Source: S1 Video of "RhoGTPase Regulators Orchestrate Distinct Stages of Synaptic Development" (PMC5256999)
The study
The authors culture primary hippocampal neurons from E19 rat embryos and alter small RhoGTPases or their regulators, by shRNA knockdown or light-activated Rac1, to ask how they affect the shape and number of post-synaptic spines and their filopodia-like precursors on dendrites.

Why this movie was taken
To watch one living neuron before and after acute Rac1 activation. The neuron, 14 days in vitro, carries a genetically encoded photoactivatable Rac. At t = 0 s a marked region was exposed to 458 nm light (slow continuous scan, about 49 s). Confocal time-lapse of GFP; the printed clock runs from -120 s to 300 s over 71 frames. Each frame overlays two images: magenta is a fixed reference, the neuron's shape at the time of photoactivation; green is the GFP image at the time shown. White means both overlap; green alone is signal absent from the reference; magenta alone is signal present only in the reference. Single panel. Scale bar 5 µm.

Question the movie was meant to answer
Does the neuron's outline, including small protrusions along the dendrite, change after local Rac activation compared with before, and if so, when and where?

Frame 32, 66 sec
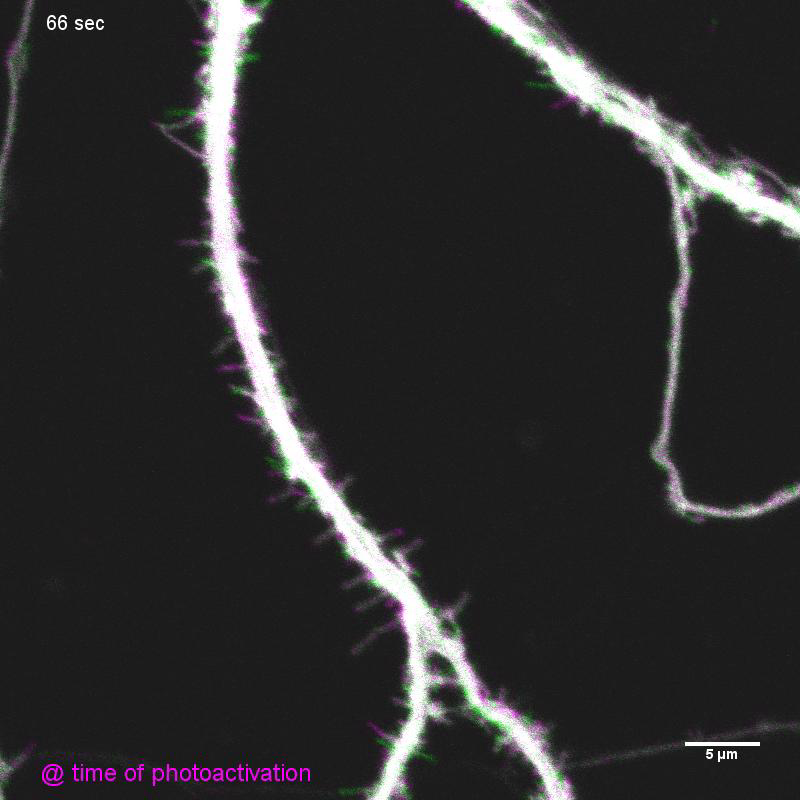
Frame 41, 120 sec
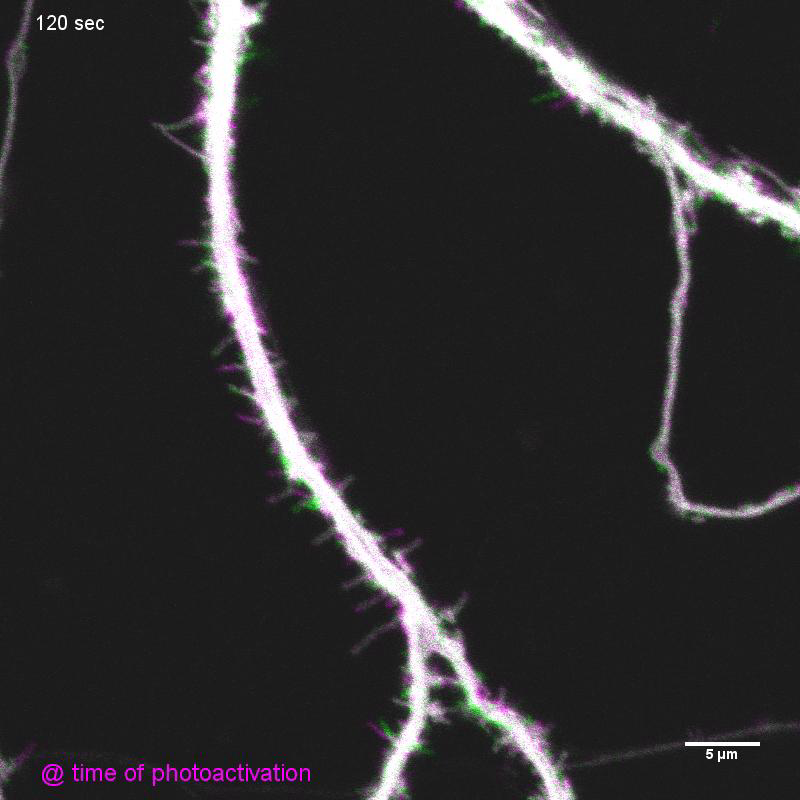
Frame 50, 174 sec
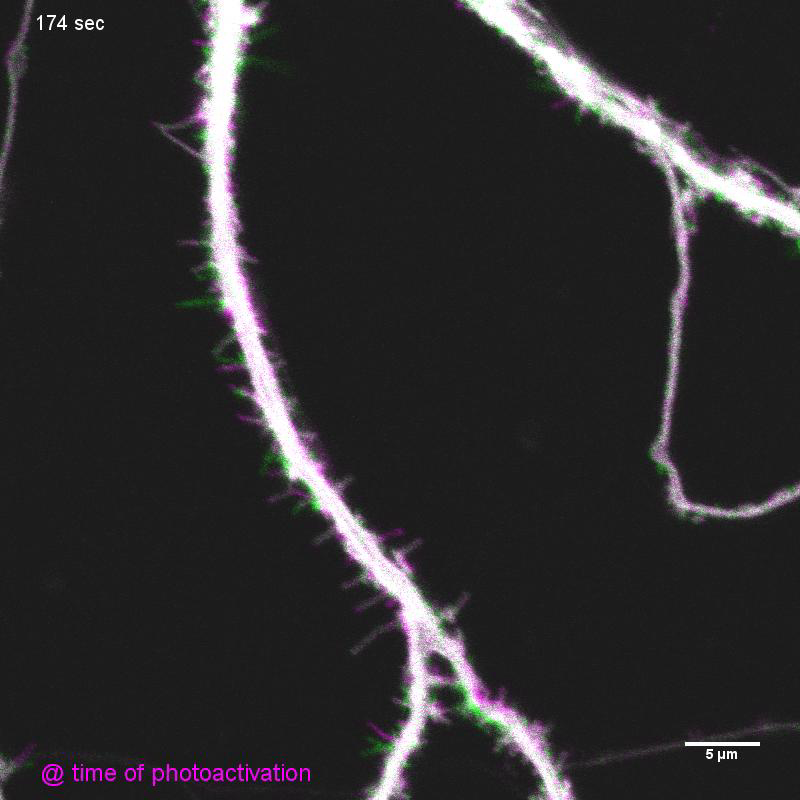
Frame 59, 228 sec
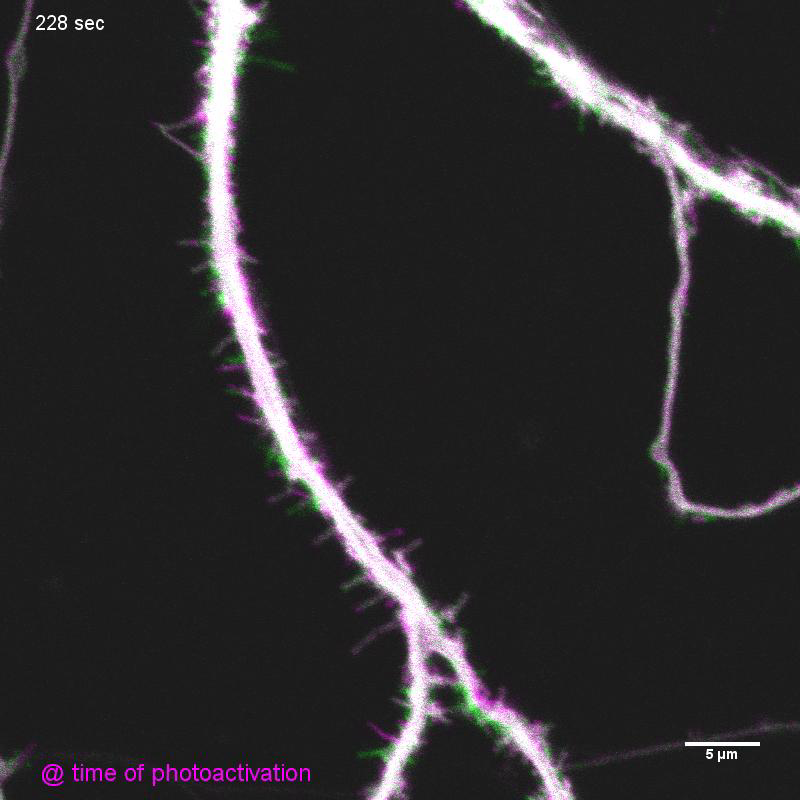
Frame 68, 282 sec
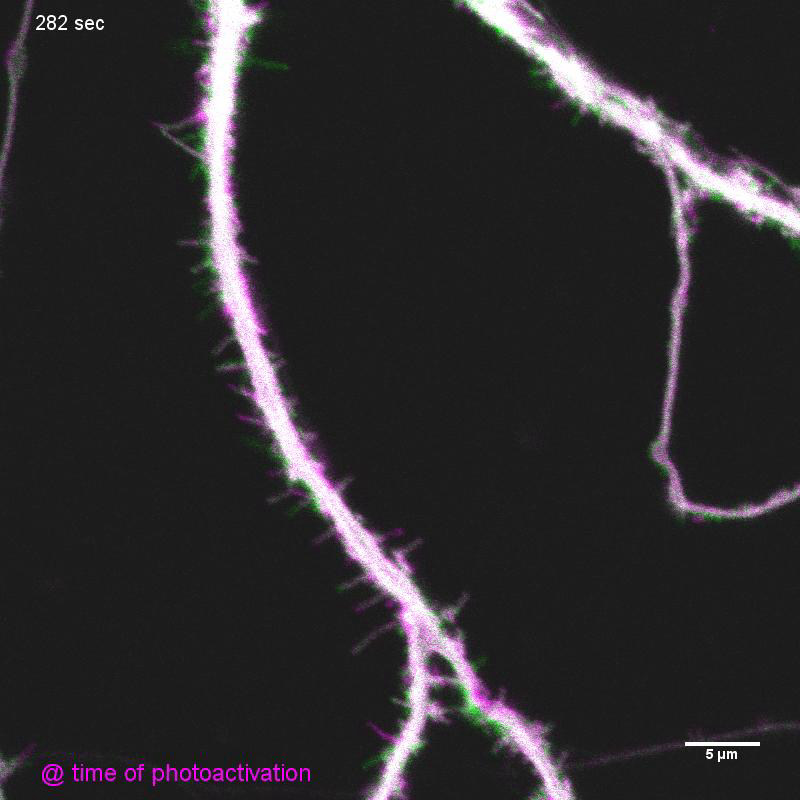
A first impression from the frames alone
New protrusions cluster at the borders of the Rac-lit segment, with delays of tens of seconds to minutes, while the lit shaft forms no sheet or spine-like head. Seen: this stretch made no lasting new protrusion during the baseline. After the pulse it gained a process beside the looping filopodium (blur from 18-24 s, clear at 54-66 s), a lasting thickening at the lower border, a filopodium about 3 µm long just below that border (132-204 s), and late protrusions at both borders (from about 252 s). The middle of the lit segment changed least. Known: Rac1 drives branched actin through WAVE and Arp2/3, which dendritic filopodia also need to start. Inference: protrusions might form where active Rac falls off steeply, or where it meets unperturbed actin supply, whereas uniform activation in the middle might favour cortical actin or be damped by feedback. Events are few, focus drifts, and one large filopodium arose well outside the light, so chance is not excluded.

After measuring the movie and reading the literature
New filopodia near light; edge preference not shown
In one neuron, four small outgrowths appeared near a spot where light switched on Rac1, but at least three others arose farther away, the quiet middle was already bare, and without a light control neither a local light effect nor a preference for the spot's edge is shown.

First, what is missing: there is one cell, one light pulse, and no light-dead, sham or GFP-only control. Cause cannot be tested here.

Dendrites of young neurons keep putting out and withdrawing filopodia, and Rac1 favours their birth. The finding claims a rule: births cluster at the border of the lit segment.

All four named events near the circle are visible. A fan-shaped blur, then a second process, appear beside the looping filopodium (frames 24-33). The lower-border thickening is not lasting: it peaks at frame 32, fades and returns. A filopodium about 3 µm long grows below the border and bends (frames 46-56). A small late process emerges at the upper border (frames 60-70). No sheet or head forms inside the circle.

The edge rule fails its tests. The lit middle was bare before light, with 49 protrusion pixels per µm against 125 at the border; relative to that, core and border gained about equally. At least three similar filopodia arose 6.5 to 21 µm away, one at frame 24. About 9% of overlapping sham circles match the border gain; of nine spaced shams, between zero and two do, depending on threshold. Zero births before against three to five after is expected by chance 19-37% of the time.

One measurement speaks against plain chance. In equal windows, gained area near the circle was 7 pixels before light, stayed at 3-5 at first and reached 110 later, while the rest of the field showed no rise. With one baseline window and few events this is not proof, but it keeps a modest, delayed, local Rac effect open, at about 35%. It does not favour the edge over the middle.

The movie also has traps. Focus shifted during frame 23 and the magenta reference changes at the pulse. The lit shaft dims and nearly refills 12 s later on the clock, which suggests mixing, though defocus contributes. LOV2 reverts in about a minute, while two of four events peak more than 150 s after the pulse. Methods give 488 nm for GFP, a line used to open LOV2; if it was used here, imaging itself may have activated Rac everywhere. These points are inference.

The paper shows this movie as evidence of new spine precursors, and counts only whole neurons under room light; Fig 1 and S1 Fig do not show the experiment. The nearest related work places initiation at Rac-dependent actin patches. Edge placement is unreported in what I found, but also undemonstrated.

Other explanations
A. Light-raised filopodium initiation in and around the lit stretch, no edge preference (about 35%). For: time rise limited to the border zone; similar core and border gain relative to baseline bareness; population result in Fig 3A (p=0.047). Against: no light-dead control, one baseline window, few events, far births, possible field-wide 488 nm activation.
B. True preference for the falling edge of Rac activity (about 5%). For: raw border gain about 3 times the core; middle quiet; 4 events near edges. Against: core bare at baseline; sham rank about 0.1 and threshold-dependent; rapid refill of the shaft; two of four events peak more than 150 s after the pulse, longer than LOV2 reversion of about 1 min.
C. Focus change and drift make existing processes appear (about 5% as the main cause; it could contribute to event 1, present from frame 24). For: refocus in frame 23, changed reference. Against: event 3 moves and bends sharply in focus; result survives exclusion of pixels present at frames 23-25.
D. Bleaching or photodamage silences the centre (below 5%, within the remainder). For: dimming. Against: brightness and outline recover.

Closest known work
Nearest: PMC5256999 (source, opened): same movie, new precursors after light. What is left as new is only the placement at the edge, which is not shown.
PMC4381785 (ArhGAP44, opened in passages): Rac1 overexpression raises dendritic protrusion dynamics; TIAM recruitment gives ectopic actin-rich structures; Rac-dependent patches seed filopodia. Differs: no local light or edge analysis.
PMC12658306 (PA-Rac1 in slice spines, opened in passages): lit spines enlarge; LOV2 reverts in about 1 min, Rac leaves spines with tau 1.35-1.80 min. Differs: spine heads, not shaft births.
PMC8042924 (PA-Rac1 ruffles, opened in passages): discontinuous light gives no ruffles, filopodia stay. Differs: RPE1 cells.
PMC9998662 (EVL/MIM, opened in passages): Arp2/3 and MIM in filopodium initiation; 488 nm used for LOV2.
PMC4428443 (LOV review, opened in passages): LOV absorbs maximally near 450 nm.
No paper found reports births at the edge of a Rac-lit dendrite; only open papers were searched.

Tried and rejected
Component birth detector, equal windows: 2 births in the one baseline window (both far), 0-2 after light; near the circle 0 before, the same one filopodium in two overlapping windows and one late process after. Counting births thus shows no rise, whereas gained area in the border zone does; I report both. Spaced sham test: 2, 0, 1, 1, 2 of 9 shams at or above the real value for five settings; only one setting favours the finding clearly. Raw core-against-border contrast was rejected as evidence because the core was bare before light. A biological step at frames 22-24 was rejected because the scan was refocusing. Intensities are display-scaled and saturated, so no bleach-recovery rate was fitted. The detector finds visible cases (retracting filopodium x183 y75; new one x542 y80).

